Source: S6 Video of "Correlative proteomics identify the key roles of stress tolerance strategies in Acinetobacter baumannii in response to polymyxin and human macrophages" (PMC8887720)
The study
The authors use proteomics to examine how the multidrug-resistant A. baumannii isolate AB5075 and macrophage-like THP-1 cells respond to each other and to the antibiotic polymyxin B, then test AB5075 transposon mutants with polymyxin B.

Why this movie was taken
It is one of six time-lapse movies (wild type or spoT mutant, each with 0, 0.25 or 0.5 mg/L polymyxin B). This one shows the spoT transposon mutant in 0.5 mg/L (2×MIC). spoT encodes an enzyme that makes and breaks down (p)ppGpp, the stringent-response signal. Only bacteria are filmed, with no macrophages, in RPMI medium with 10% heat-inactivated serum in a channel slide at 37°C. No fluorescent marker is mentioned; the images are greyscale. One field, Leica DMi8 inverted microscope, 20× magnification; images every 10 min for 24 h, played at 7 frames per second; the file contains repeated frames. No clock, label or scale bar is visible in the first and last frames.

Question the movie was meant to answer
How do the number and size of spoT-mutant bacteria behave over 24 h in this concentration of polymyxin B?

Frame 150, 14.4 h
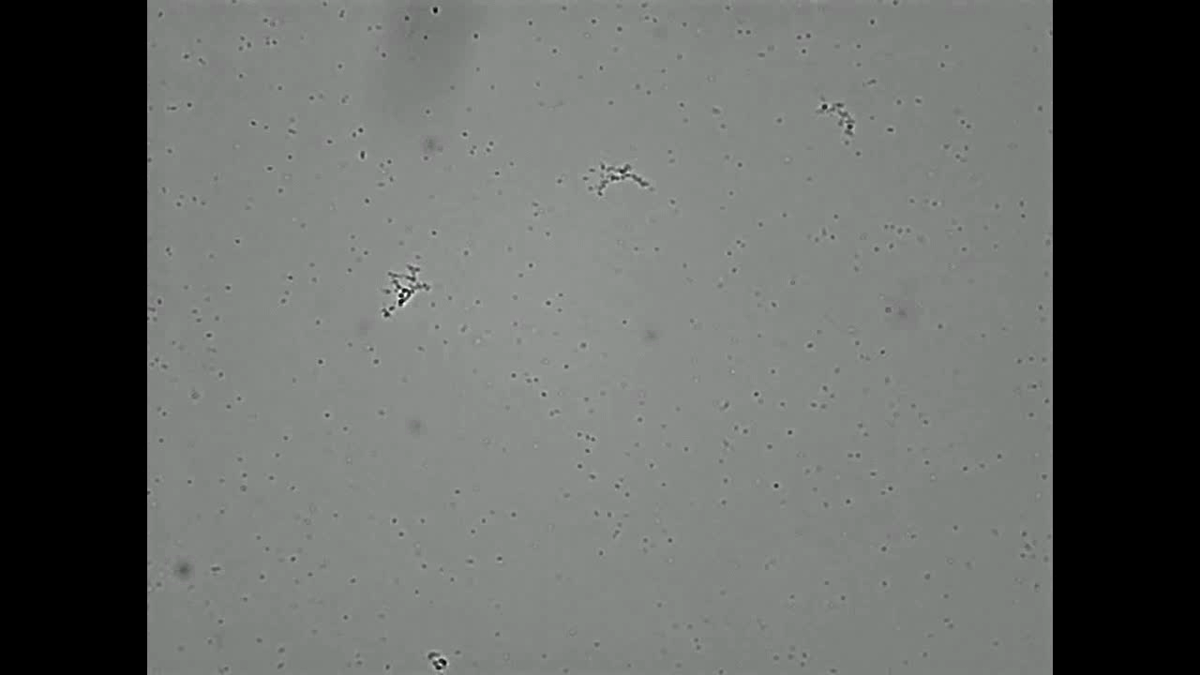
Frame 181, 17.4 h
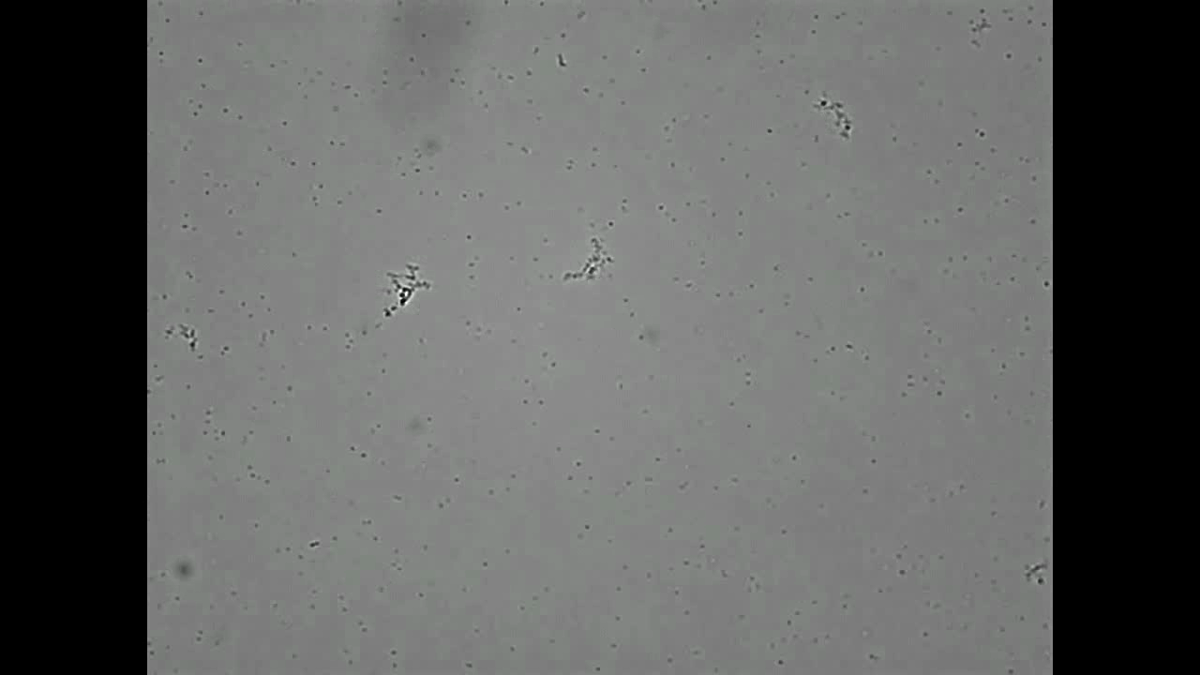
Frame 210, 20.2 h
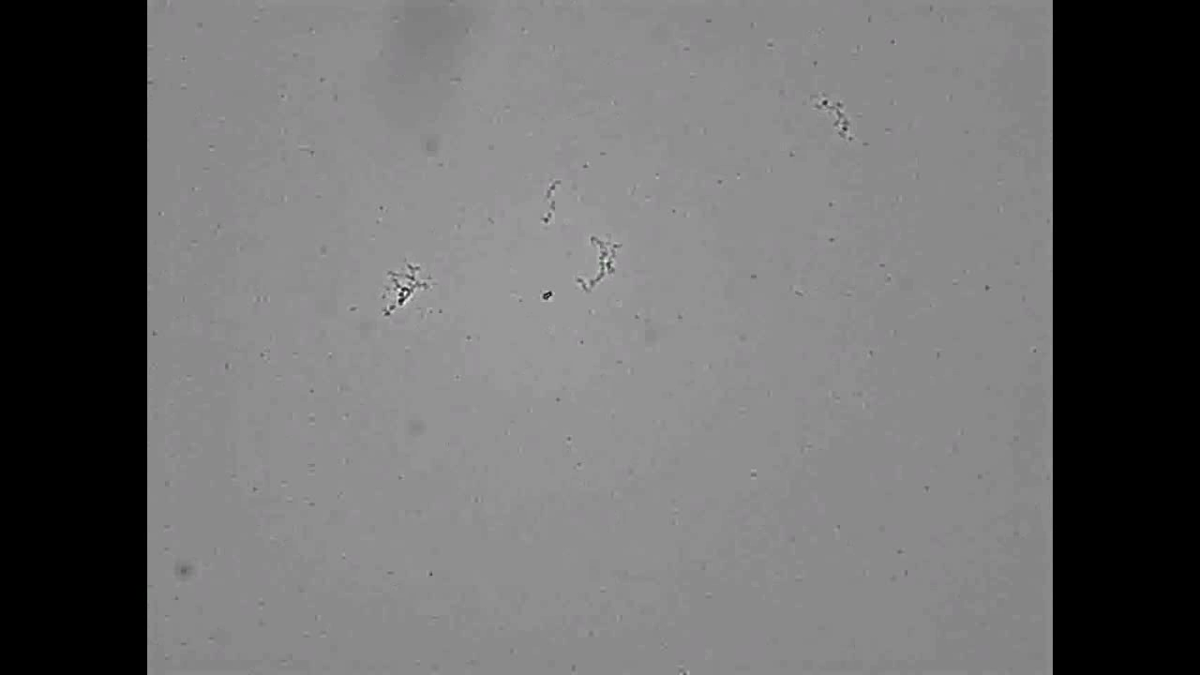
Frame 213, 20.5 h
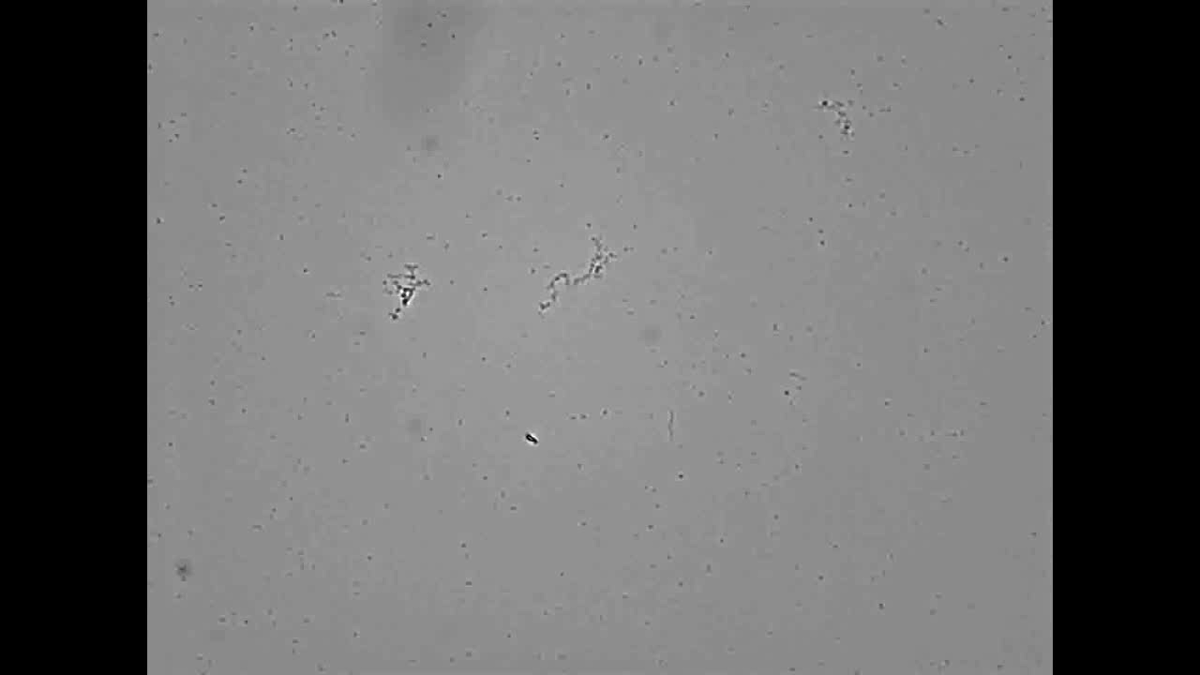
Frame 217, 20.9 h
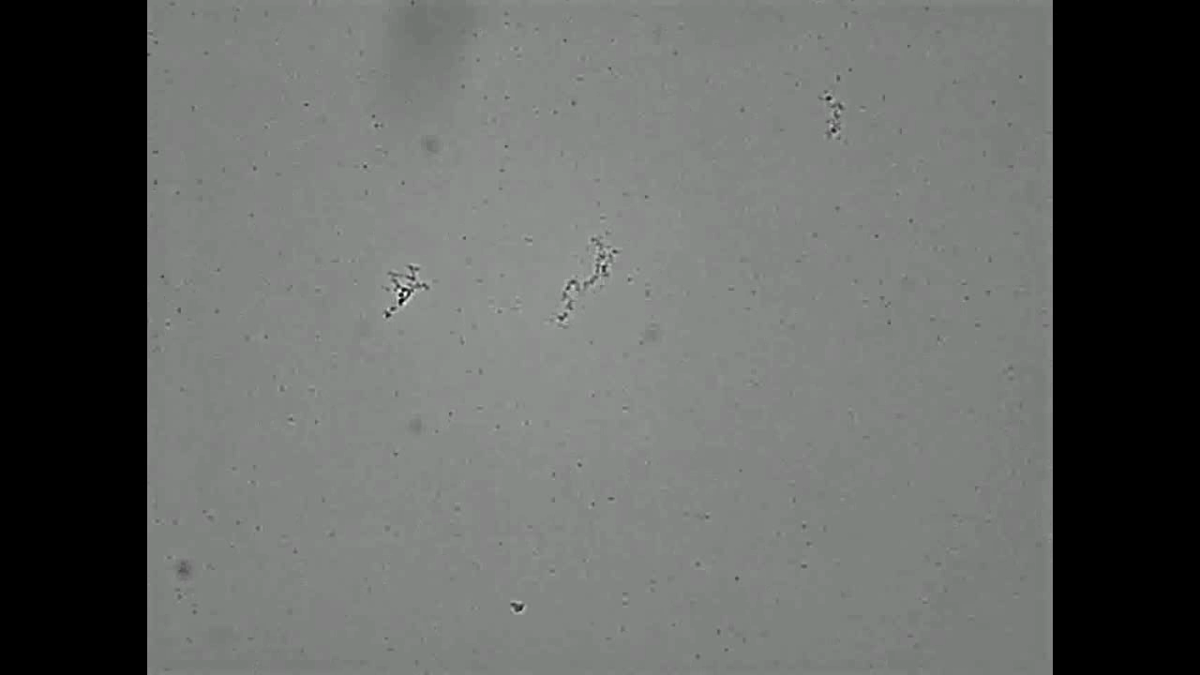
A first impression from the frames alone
A fixed cluster keeps the same cells and outline for about ten hours: no visible growth and no visible loss. Seen: from about 13.5 to 24 h this cluster stays at one site, bends, and keeps a similar size and beaded shape. Because it does not drift, it is a better internal test of fate than counts of free cells. A growing group should have enlarged within a few doublings, and a lysing one should have thinned or broken up. Inference: its members are in deep arrest or dead with intact walls, which agrees with the flat free-cell count. Shedding of daughters cannot be excluded.

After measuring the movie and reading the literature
One stuck bacterial clump stays unchanged under antibiotic
One clump of spoT-mutant bacteria stuck in place under polymyxin B kept the same branches and spots, with no visible growth or break-up, for about 10.7 hours; whether its bacteria were dead or only stopped was not tested.

Whether these bacteria were dead or only arrested cannot be tested in this movie: there is no dye and no wash-out. What can be tested is the first reader's observation that one anchored group of spoT-mutant bacteria keeps its size and shape for about ten hours in 0.5 mg/L polymyxin B. The pixels bear that out for this one cluster.

It drifts in already formed around frame 119, catches by about frame 138, and then only sways and pivots. Many frames are repeats, but 66 distinct ones cover this period. Dark area is 543 ± 27 px, with quarter medians of 552, 541, 532 and 532. After correcting shift and rotation, all 66 frames match the starting shape at r=0.83-0.99, whereas other clusters fitted to the same template reach only 0.33-0.44. All 15 early intensity peaks are present late, although the merged core hides single cells. One synthetic new bead would have stood out.

Some measurements go the other way. After a focus correction, area falls 4% and darkness 7%, mostly in the core. Two faint peaks dimmed, two were missed at mid-time, and one peak was new. Slight fading is not excluded.

The behaviour is not universal. Of three clusters measured, only this one is unchanged throughout. Cluster B in the same movie goes from 419 to 819 px as drifting pieces join it. In S4, the same mutant at 0.25 mg/L, a cluster holds its shape for about 6 h and then changes in one step at frames 187-193, probably by capture or refolding. The other four movies fill with growing cells and hide any comparable cluster.

Biologically, ordinary growth is excluded for this cluster: the untreated mutant multiplies several-fold in hours. Wholesale break-up is excluded too, and shedding or balanced replacement would have to rebuild the same branches every time. Plate counts in the paper show heavy killing of spoT, at a higher dose and density, which favours death. But some AB5075 cells stained with propidium after a polymyxin probe can still divide, so appearance cannot decide.

The paper already plots flat counts, calls replication suppressed and reports that cell size did not increase. I found no passage that follows a cluster. It is known elsewhere that not all colistin-killed bacteria lyse, and that bacteria hit by a cationic peptide stop growing and do not recover. This is a clean internal control, a new case of a known kind.

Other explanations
1. Dividing with all daughters shed: about 3%. The same outline would have to return in 66 of 66 frames; single extra beads are detectable. Slow division of one or two merged core cells is not excluded.
2. Lysis balanced by capture: about 2%. Replacements would have to land at the same places (r=0.98 against a mismatch null of 0.33-0.44).
3. Partial fading or slow leakage: about 15% that the 4-7% loss is biological; it tracks focus.
4. Frozen or spliced video: rejected; free cells change and the cluster pivots between distinct frames.
5. Debris or serum precipitate rather than bacteria: about 5% for the whole object; beads resemble free cells and cluster B forms from drifting pieces, but the dark core could include debris.

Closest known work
Nearest: PMC8887720 (opened; source), same movie: flat counts, flat cell size, suppressed replication. What is left as new: one anchored cluster followed for 10.7 h, which rules out that its flat size hides turnover.
PMC8743629 (opened passages): colistin on E. coli; says lysis lags killing and not all colistin-killed bacteria lyse. Same principle; bulk optical density, other species.
PMC6338858 (opened passages): LL-37 on single E. coli; growth halts within 2 min, cells shrink and permeabilise, growth does not resume after an 80 min rinse. Similar fate; other peptide and species, about 1 h.
PMC13595966 (opened passages): AB5075 with a fluorescent polymyxin probe and propidium iodide, 1 h time-lapse; some PI-positive cells divide. Same isolate name; short, not spoT.
PMC12578643 (opened passages): polymyxin B on E. coli; outer-membrane disruption before major, possibly lytic, release.
PMC11356899 (opened passages): SEM of colistin-treated A. baumannii at 30 min; shrunken and ruptured cells.
PMC12742793 (opened passages): polymyxin B induces ppGpp in A. baumannii; no such imaging found.
PMC7269485 (opened passages): 24 h automated microscopy of P. aeruginosa with polymyxin B; no single-cell fate found.

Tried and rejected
Frozen or duplicated footage: 147 distinct frames and a pivoting cluster. Blind measurement: synthetic beads, cluster B's gain and the S4 step are all detected. Alignment that fits anything: the mismatch null is 0.33-0.44. A stable S4 outline for the whole period: my first claim, rejected by the alignment. The upper-right edge cluster: my box missed it, so it is not counted. Dark percentages of about 19% in the main movie include the black border, and the frame 25 count is a failed segmentation; neither is used.

